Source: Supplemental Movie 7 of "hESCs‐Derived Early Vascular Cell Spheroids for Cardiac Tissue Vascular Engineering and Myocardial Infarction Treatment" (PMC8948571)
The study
The authors derive early vascular cells (EVCs) from human embryonic stem cells (line H9) and combine them, as single cells or spheroids, with heart muscle cells in hydrogels to build cardiac tissue containing vessels.

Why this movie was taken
It shows a living 3D-bioprinted patch of neonatal rat cardiomyocytes (10 million per mL) plus human EVC spheroids (500 per mL; average diameter about 145 µm at day 5) in a fibrin-based gel, anchored to a 1 × 1 cm plastic frame. Epinephrine (200 nM) was added after 3 days of culture. A companion movie shows a patch with cardiomyocytes only. Single-panel view, apparently transmitted light without fluorescent markers, so colour carries no label. Scale bar 100 µm. Patch age, frame interval and duration are not stated; no clock is printed. The dark round object at lower left is not labelled. The file numbering does not follow the movie numbering, so the match rests on the caption.

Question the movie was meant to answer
What movement, if any, does the patch tissue show when EVC spheroids are included, and how is it distributed over the field and over time?

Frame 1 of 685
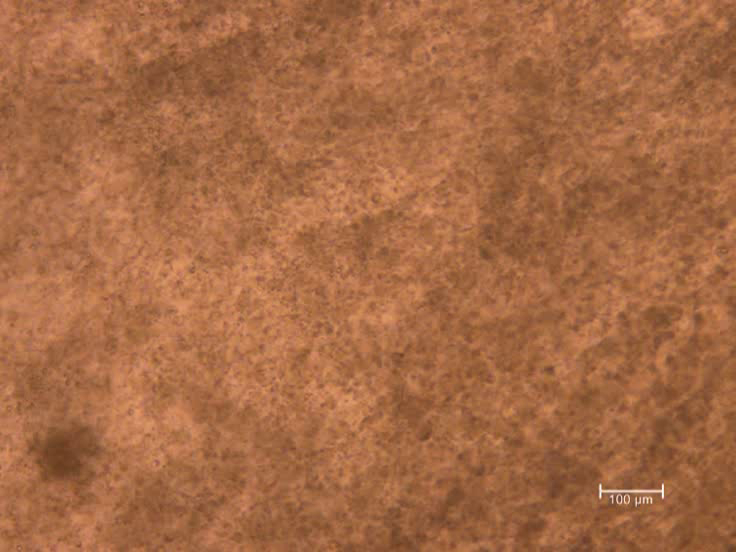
The patch is a small engineered heart muscle, in which neonatal rat cardiomyocytes supply the force, fibrin-based gel carries it, and human EVC spheroids are included as a source of vessel-forming cells. In cardiomyocytes generally, each action potential lets calcium in, calcium release from the sarcoplasmic reticulum amplifies it, and the sarcomeres shorten; neonatal cells often fire spontaneously, and gap junctions let neighbours fire together. Because the frame anchors the patch, shortening should appear as tissue being tugged and then recoiling. Epinephrine, acting through β-adrenergic receptors and cAMP, typically raises beat rate and force, although this movie has no untreated interval marked for comparison.

Here the cells form a dense, continuous layer several cells deep, so overlapping bodies blur individual outlines. Faint oblique streaks suggest that some cells or matrix have aligned, perhaps along tension or the printing direction. The dark, fuzzy-edged body, roughly 100 µm across, is in the size range of an EVC spheroid, but a cardiomyocyte clump or dead aggregate is also possible. One still cannot show whether the tissue is contracting or resting. The test is whether displacement recurs, and whether separate regions move together, as a coupled tissue would, or independently, as isolated islands would.

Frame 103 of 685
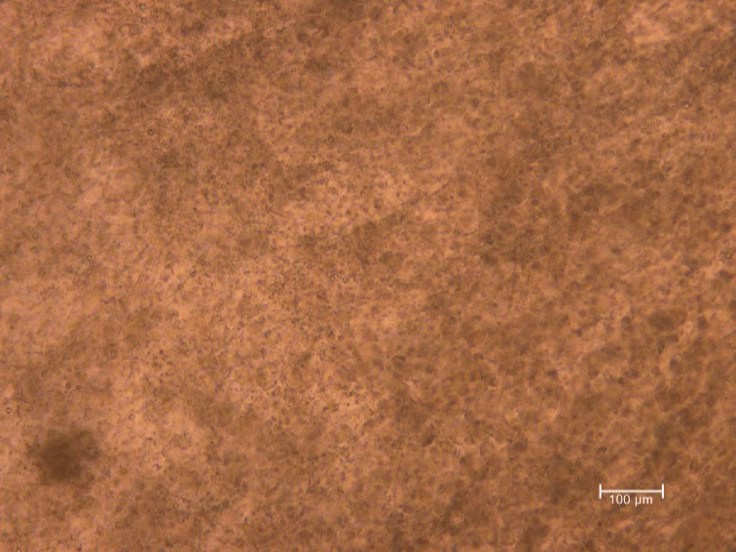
The patch beats twice here: its cardiomyocytes are already contracting at frame 1, relax by about frame 17, and contract again from frame 43 to 69 before resting through frame 103. The complete beat carries the whole field round a loop. Cells everywhere first move about 6 µm diagonally away from the dark body with little change in spacing, so tissue outside the view probably shortens first and tows this region. Cells far from the body then swing toward its side, lying about 8 µm from rest at frame 55, while the tissue along that axis shortens by about 0.5%, which suggests that cardiomyocytes within view now contract too. A crosswise movement of about 5 µm at frame 62 ends in recoil to the starting position.

The dark body travels the same loop with its neighbours, only about 60% as far, so it is probably embedded and carried passively. The swing starts on the far side and reaches the body's surroundings one to two frames later, so force or activation may spread that way. Electrical coupling is not shown. The pulls peak about 52 frames apart, but the frame interval is unknown and no epinephrine effect can be read.

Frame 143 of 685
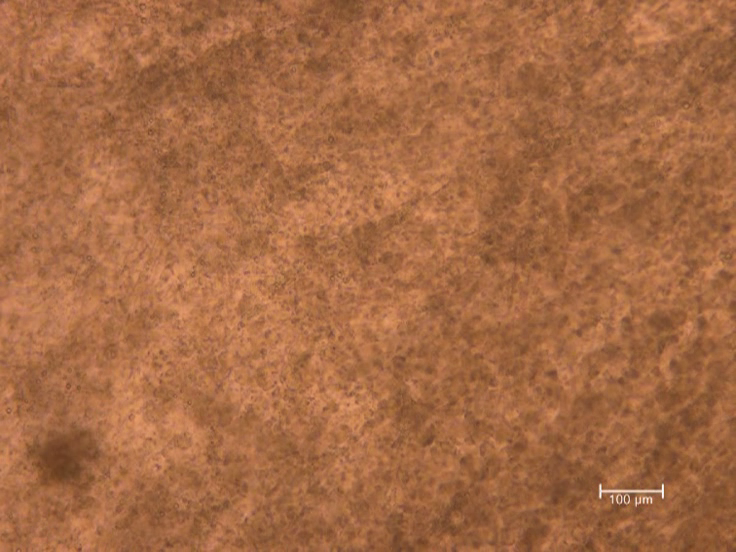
The patch gives another full beat from about frame 107 to 139 and is back at rest by frame 143. Cells again shift together diagonally away from the dark body, by about 6 µm at frame 115, then swing toward its side. At frame 123 those far from the body lie about 9 µm from rest, and a crosswise movement of about 5 µm follows near frame 129. The same sequence as the previous beat suggests that the cardiomyocytes are activated in a repeatable order, so that different parts of the patch pull on this region in turn.

During the swing the tissue shortens by about 0.6% along the axis of the pull, so this region is probably contracting as well as being carried. Calcium is then cleared and the stretched fibrin and frame anchors return the tissue to within half a micrometre of its starting length, so elastic recoil dominates. The dark body follows the loop over a shorter path, again as passive cargo would.

The pull comes about 67 frames after the last, against about 52 before, so the rhythm is recurrent but not strictly even.

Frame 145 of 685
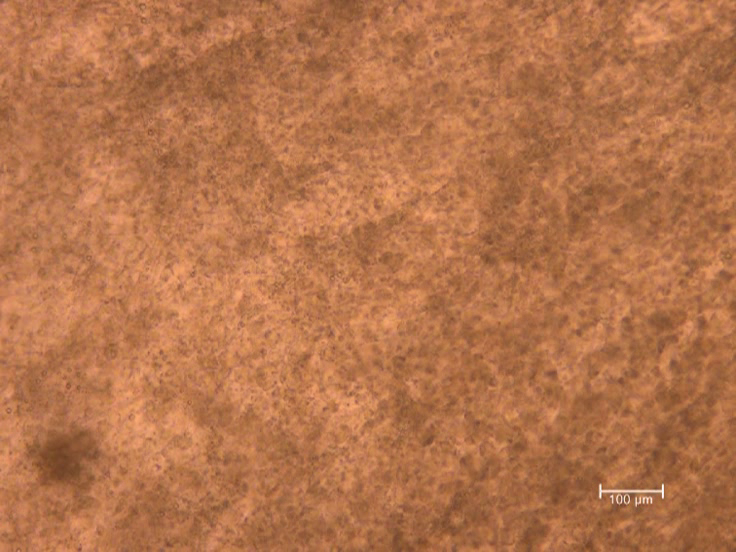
The patch stays at rest over these two frames. The small cells and the dark body keep the same positions relative to one another, with no shared shift like the roughly 10 µm pull at frame 123. The slight change in texture and brightness comes without displacement, so it is an image effect and not shortening.

The cardiomyocytes are therefore probably between beats, with cytosolic calcium low, the sarcomeres relaxed, and the fibrin and frame anchors holding the tissue at its resting length. Because these frames are nearly consecutive, they show that the tissue is still at its resting position, with no measurable recoil or creep left from the last beat. An interval this short cannot reveal the beat rate or any effect of epinephrine.

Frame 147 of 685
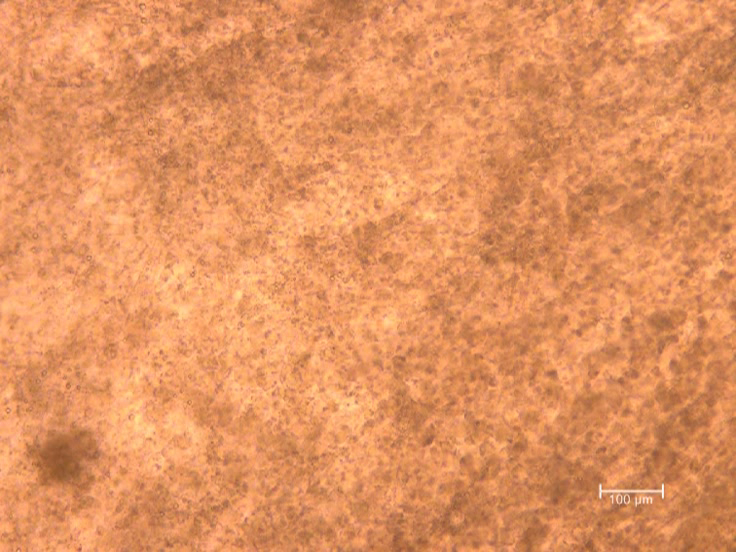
The patch remains at rest, with its cardiomyocytes probably still between beats: the small cells near the dark body, and the body itself, keep their positions to within about a micrometre, far less than the roughly 10 µm pull at frame 123. The whole field brightens at once without any cell moving, which points to a lamp or exposure change. Shortening or thickening of the tissue should instead have dragged cells along, as the earlier beats did.

The tissue's steadiness means that neither active shortening nor slow recoil is detectable here, so the fibrin and its anchors are still holding the same resting length. The dark body's stillness alongside its neighbours agrees with its being embedded, but without a pull it adds no new test of how force spreads. Two frames of quiet say nothing about beat rate or epinephrine.

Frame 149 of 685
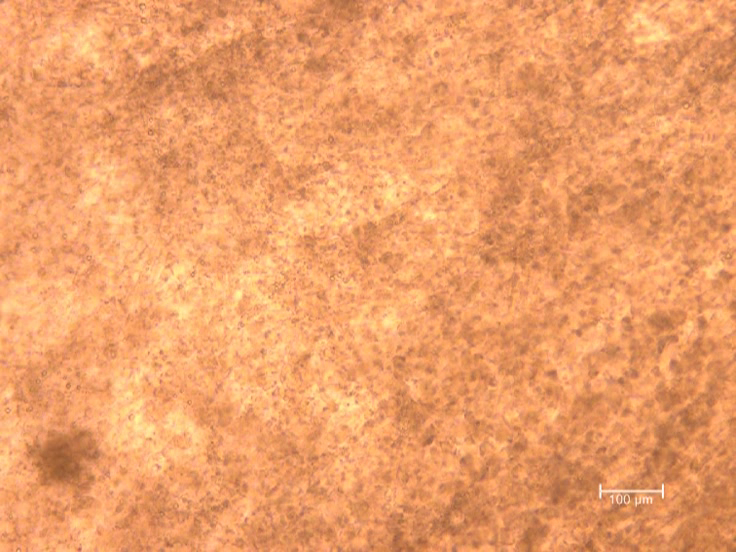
The patch is still at rest, with its cardiomyocytes probably between beats. Small round cells near the dark body and on the far side of the field keep their positions to within about a micrometre, as does the dark body itself, so no pull like that at frame 123 has begun. Every part of the field brightens again by about 5–8%, continuing the exposure change, and the pale areas look patchy because they approach saturation. The tissue itself has not thinned or thickened.

Since frame 143, every moment examined has shown the same resting position, which fits relaxed sarcomeres and a gel whose tension is balanced by its anchors. It does not show that the cells are electrically silent, because calcium is not reported and weak local twitches could be too small to see.

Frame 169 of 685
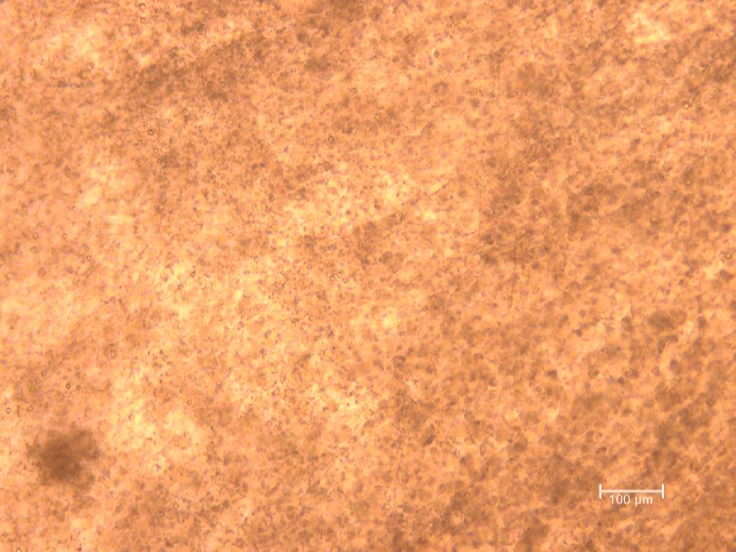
The patch stays relaxed from frame 149 to frame 169, so its cardiomyocytes are in a genuine pause between beats. Cells in the middle of the field, those near the dark body and the body itself hold their positions to within about half a micrometre throughout, with neither a pull like that at frame 123 nor a slow drift.

The beats so far each lasted about 25–32 frames, so none of that kind could have slipped through. During the pause, calcium is probably low and the sarcomeres relaxed, with the anchored fibrin holding the resting length. The tissue has been quiet since about frame 141, a rest about as long as a beat, much like the one between the two preceding beats. Its movement is therefore episodic, with multi-step pulls separated by true rest, but the unknown frame interval prevents a rate in beats per minute or any judgement of epinephrine.

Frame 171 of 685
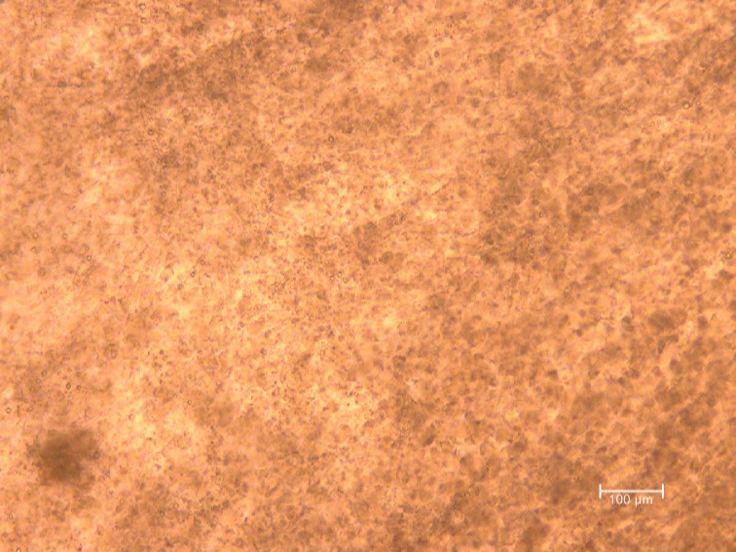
The patch stays at rest, and the pause in beating that began by frame 149 now extends to frame 171. Small round cells in the pale region beside the dark body keep their spacing and position to within about a micrometre, and the body itself does not move, so no new pull has begun there. The slight loss of contrast in the pale areas comes without displacement and is an image effect, not shortening.

The cardiomyocytes are probably still relaxed, with calcium low and the fibrin's tension balanced by its anchors. The hold shows that the tissue neither creeps nor slowly tightens during the pause, as a sustained contracture would make it do. Two more quiet frames add little beyond that: they cannot show when the next beat is due, or whether epinephrine has changed the interval.

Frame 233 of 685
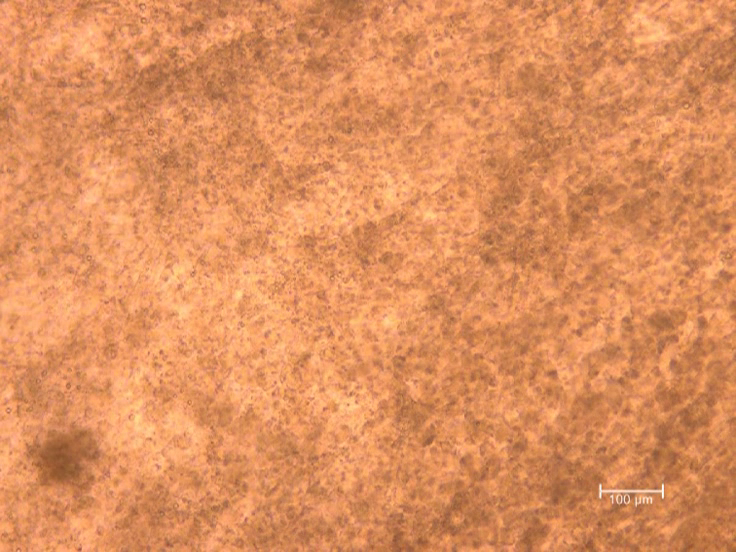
The patch beats once in this interval, from about frame 173 to 205, then rests through frame 233. Its cells repeat the familiar loop: about 6 µm diagonally away from the dark body by frame 183, then toward the body's side, where cells far from the body lie nearly 10 µm from rest at frame 189, then about 5 µm crosswise at frame 197, then home. Such close repetition in path and size suggests that the same cardiomyocytes are recruited in much the same order at each beat.

The early movement barely changes cell spacing, as expected if tissue outside the view pulls first. During the swing the region shortens by about 0.6% along the axis of the pull, so cardiomyocytes here probably join in. The dark body is carried along with its neighbours over a shorter path.

The pull peaks about 67 frames after the one at frame 123, nearly the previous gap. The tissue then returns to its resting position to within a few tenths of a micrometre, which fits full relaxation of the sarcomeres and elastic recoil of the anchored fibrin.

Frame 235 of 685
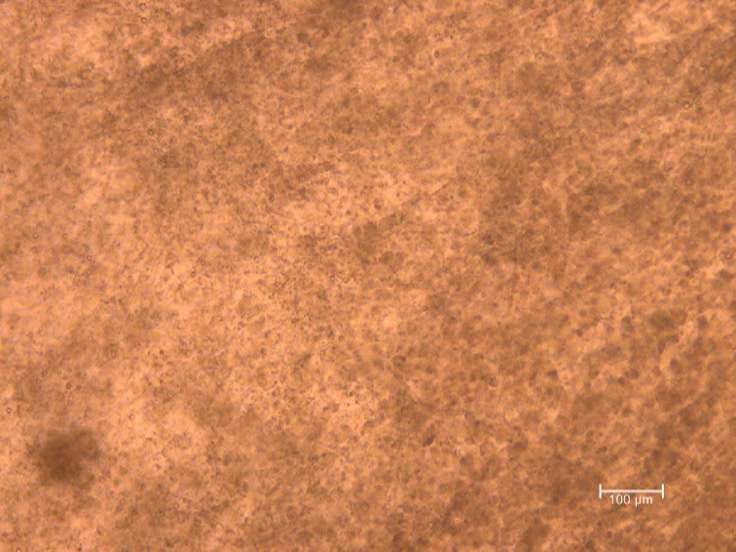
The patch is at rest from frame 233 to frame 235, with its cardiomyocytes probably relaxed between beats. Small round cells in the pale region beside the dark body, cells farther across the field and the body itself all hold their positions to within about half a micrometre. The field dims by about 9% everywhere without any cell being dragged along, so this is an exposure change and not shortening.

About 46 frames have passed since the pull at frame 189, less than any gap between beats so far (about 52–67 frames), so quiet here is what the established rhythm predicts. Had the tissue been partway through a swing like that one, cells would have shifted by several micrometres over two frames. The anchored fibrin therefore still sets the same resting length, and epinephrine's effect remains untested.

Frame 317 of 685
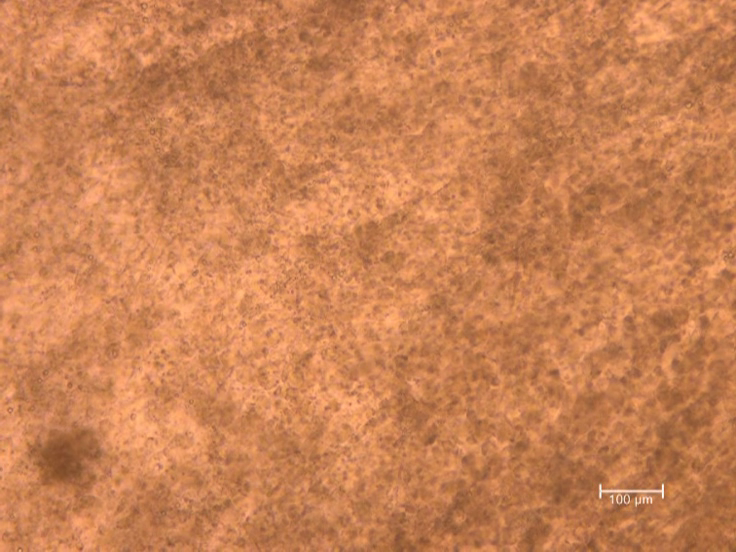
The patch beats once more, from about frame 237 to 269, so its cardiomyocytes are keeping up a recurrent rhythm. Cells first move diagonally away from the dark body, then swing toward its side, where cells far from the body lie nearly 10 µm from rest at frame 253, while the region shortens by about 0.6% along the axis of the pull. A crosswise movement of 5–6 µm near frame 261 and recoil complete the loop. The body makes the same journey over a shorter path, as embedded cargo would.

The pull follows the last by about 64 frames and is equally large, so beating has neither slowed nor weakened. The tissue then rests from about frame 271 to 311, within a fraction of a micrometre of its starting position, with no contracture or retained shortening.

By frame 317 cells across the field lie 2–4 µm farther from the body, moving together as at the start of each earlier beat. This is probably the first towing phase of another contraction. A drift of the gel would have been slower.

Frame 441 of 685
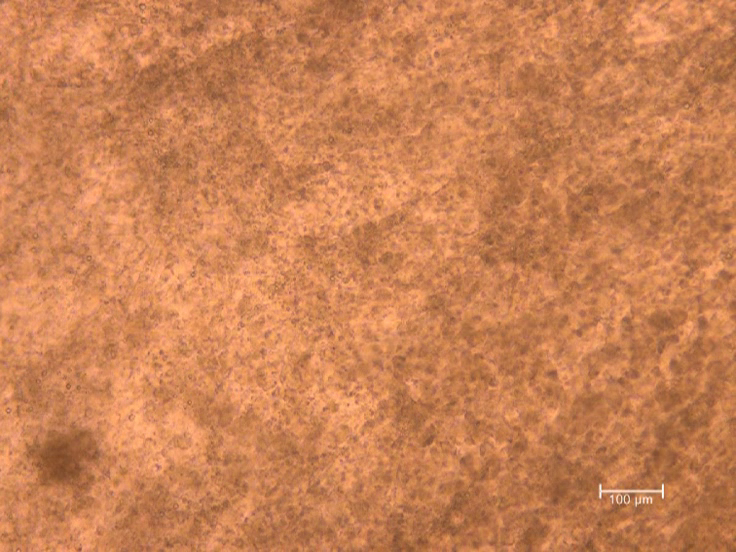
The patch completes a full-sized beat and then pauses unusually long. The movement away from the dark body continues from frame 317. Cells far from the body then swing to about 9 µm from rest, toward the body's side, at frame 327, with roughly 0.6% shortening of the region. A crosswise movement of 6 µm follows at frames 335–337, and the tissue has nearly relaxed by frame 347. The body follows its neighbours over a shorter path.

From about frame 351 to 441 there is no beat, and over the last 80 of those frames cells stay within 0.3 µm of one position. Beats had been arriving every 52–74 frames, so one was expected near frame 393 and did not come. The pacemaking cells may have failed to fire, or an impulse may have been blocked before reaching this tissue; without a voltage or calcium signal these look alike. In other ventricular cell cultures, spontaneous beat intervals fluctuate and include occasional long pauses (PMC9541716), so this need not mean damage. The steady position shows that full relaxation can be held without creep or contracture.

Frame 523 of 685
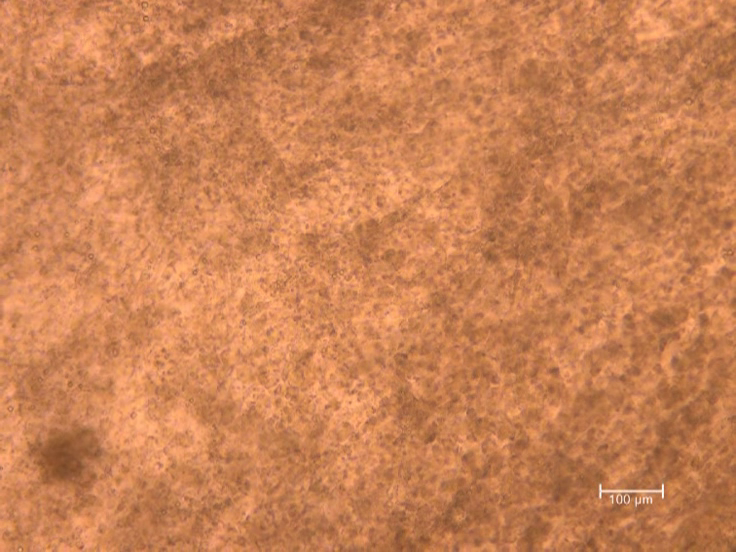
The patch resumes beating after its long pause with a contraction from about frame 443 to 473. Cells shift about 6 µm diagonally away from the dark body, then swing toward its side, and those far from the body lie about 9 µm from rest at frames 455–457. A crosswise movement of 6–7 µm at frame 463 and recoil follow. Path and size match the beats before the pause, so the cardiomyocytes had lost neither force nor order of recruitment. During the swing the region shortens by about 0.6%, which a stage shift could not produce.

The body is not left behind: it moves about 5 µm in the first phase and joins the later swing with its neighbours, although over a shorter path than far cells.

This pull peaks about 129 frames after the last, close to twice the usual gap. That fits a rhythm that omitted one beat and otherwise kept time, though a single pause cannot prove it. The tissue rests from about frame 477 to 513. By frame 523 cells again lie 4–6 µm diagonally away from the body, as at the start of every complete beat.

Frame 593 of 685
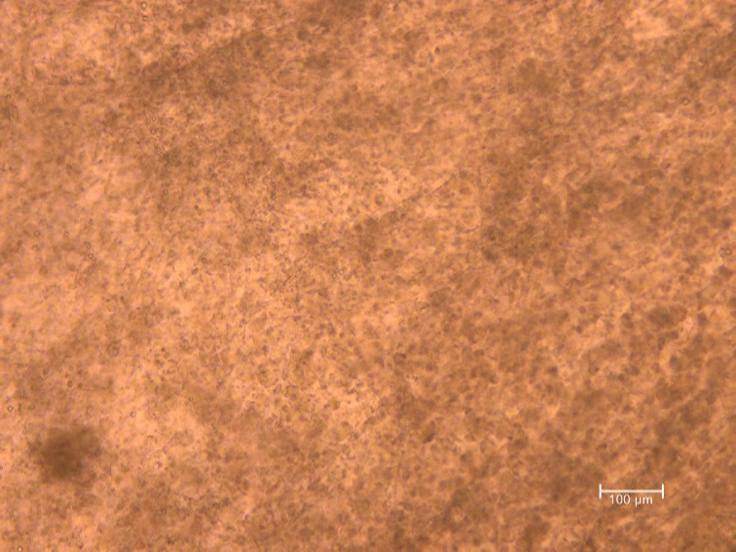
The patch completes one full beat and starts another. From the shifted position at frame 523, cells far from the dark body swing toward its side and lie more than 9 µm from rest at frame 529, while the region shortens by about 0.6%. They then move about 5 µm crosswise by frame 537 and are almost home by frame 549. Softening of the cells near frame 535 belongs to this fast late movement and not to a separate weak pull. The peak comes about 73 frames after the last, so an ordinary interval has followed the long one.

The tissue rests from about frame 551 to 579, with sarcomeres presumably relaxed and the fibrin recoiled. Slow creep is small: the resting position has moved by only about half a micrometre since the start of the movie.

From frame 583 cells leave rest together, diagonally away from the body, and at frame 593 those far from it lie about 5 µm off and those around it about 4 µm. The body moves with them. This near-uniform shift fits towing by tissue contracting outside the view, the first phase of another beat.

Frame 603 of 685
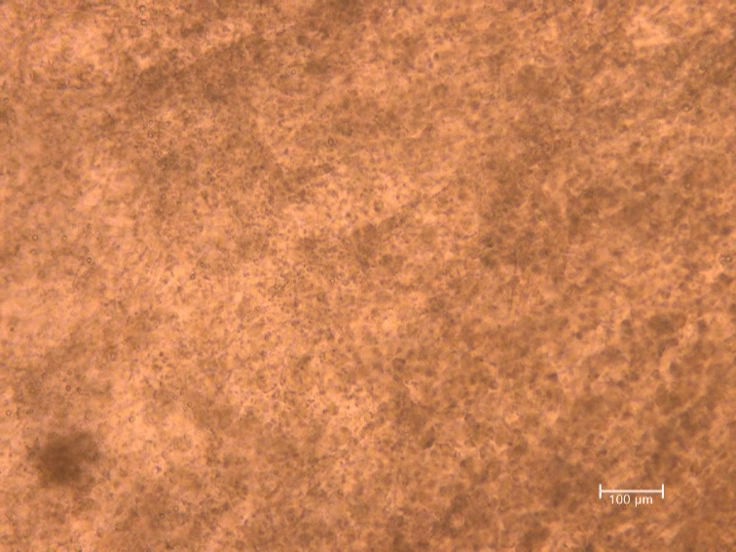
The patch passes through the main pull of a beat already under way at frame 593. Cells far from the dark body move about 8 µm toward its side between frames 595 and 597, lying more than 9 µm from rest, while the region shortens by about 0.5%. Through frame 601 they remain about 7 µm toward that side. The size and path match earlier beats, so the cardiomyocytes are contracting at their usual strength. The recording repeats images here, so the abrupt onset and the apparent hold should not be read as an unusually fast or sustained contraction.

By frame 603 the pull has reversed along its axis and far cells lie about 5 µm crosswise, with cells near the body about 4 µm crosswise. Every earlier beat showed this late crosswise movement, so it belongs to the contraction–relaxation cycle and is not a failed recoil. Different parts of the patch probably relax at different moments, letting tissue that is still shortened draw this region sideways.

The body travels with its neighbours throughout, over a shorter path than far cells, as embedded cargo would. The pull comes about 69 frames after the last.

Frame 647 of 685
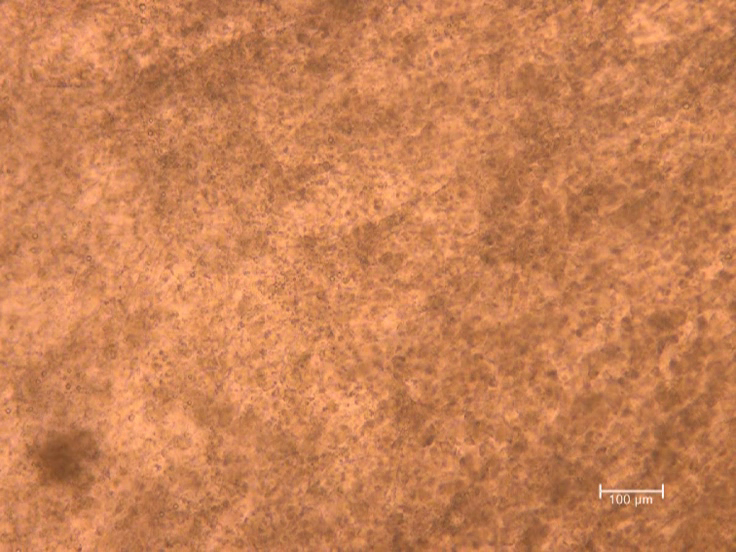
The patch finishes its beat and relaxes: the crosswise movement peaks at frame 607, about 6 µm for cells far from the dark body and 4 µm for those beside it, and nearly all of it is gone by frame 617. The body returns with its neighbours. The timing and path match the end of earlier beats, so this is the normal last step of the cycle, as calcium is presumably cleared, sarcomeres lengthen and the anchored fibrin recoils.

A drag-limited recoil would explain a slow tail, but the tissue comes home within about ten frames of the peak, as in earlier beats, so no unusual viscous lag is needed. Nor does stage drift fit, because far cells move farther than near cells and the movement recurs with each beat.

From about frame 619 to 647 the tissue is still, within a few tenths of a micrometre of its position before the beat, so no lasting shortening or creep has built up. Every other frame was at rest, which excludes a missed beat of the usual length. At the usual spacing of 64–74 frames another pull would not be due until after frame 647, so this quiet is expected and says nothing about epinephrine.

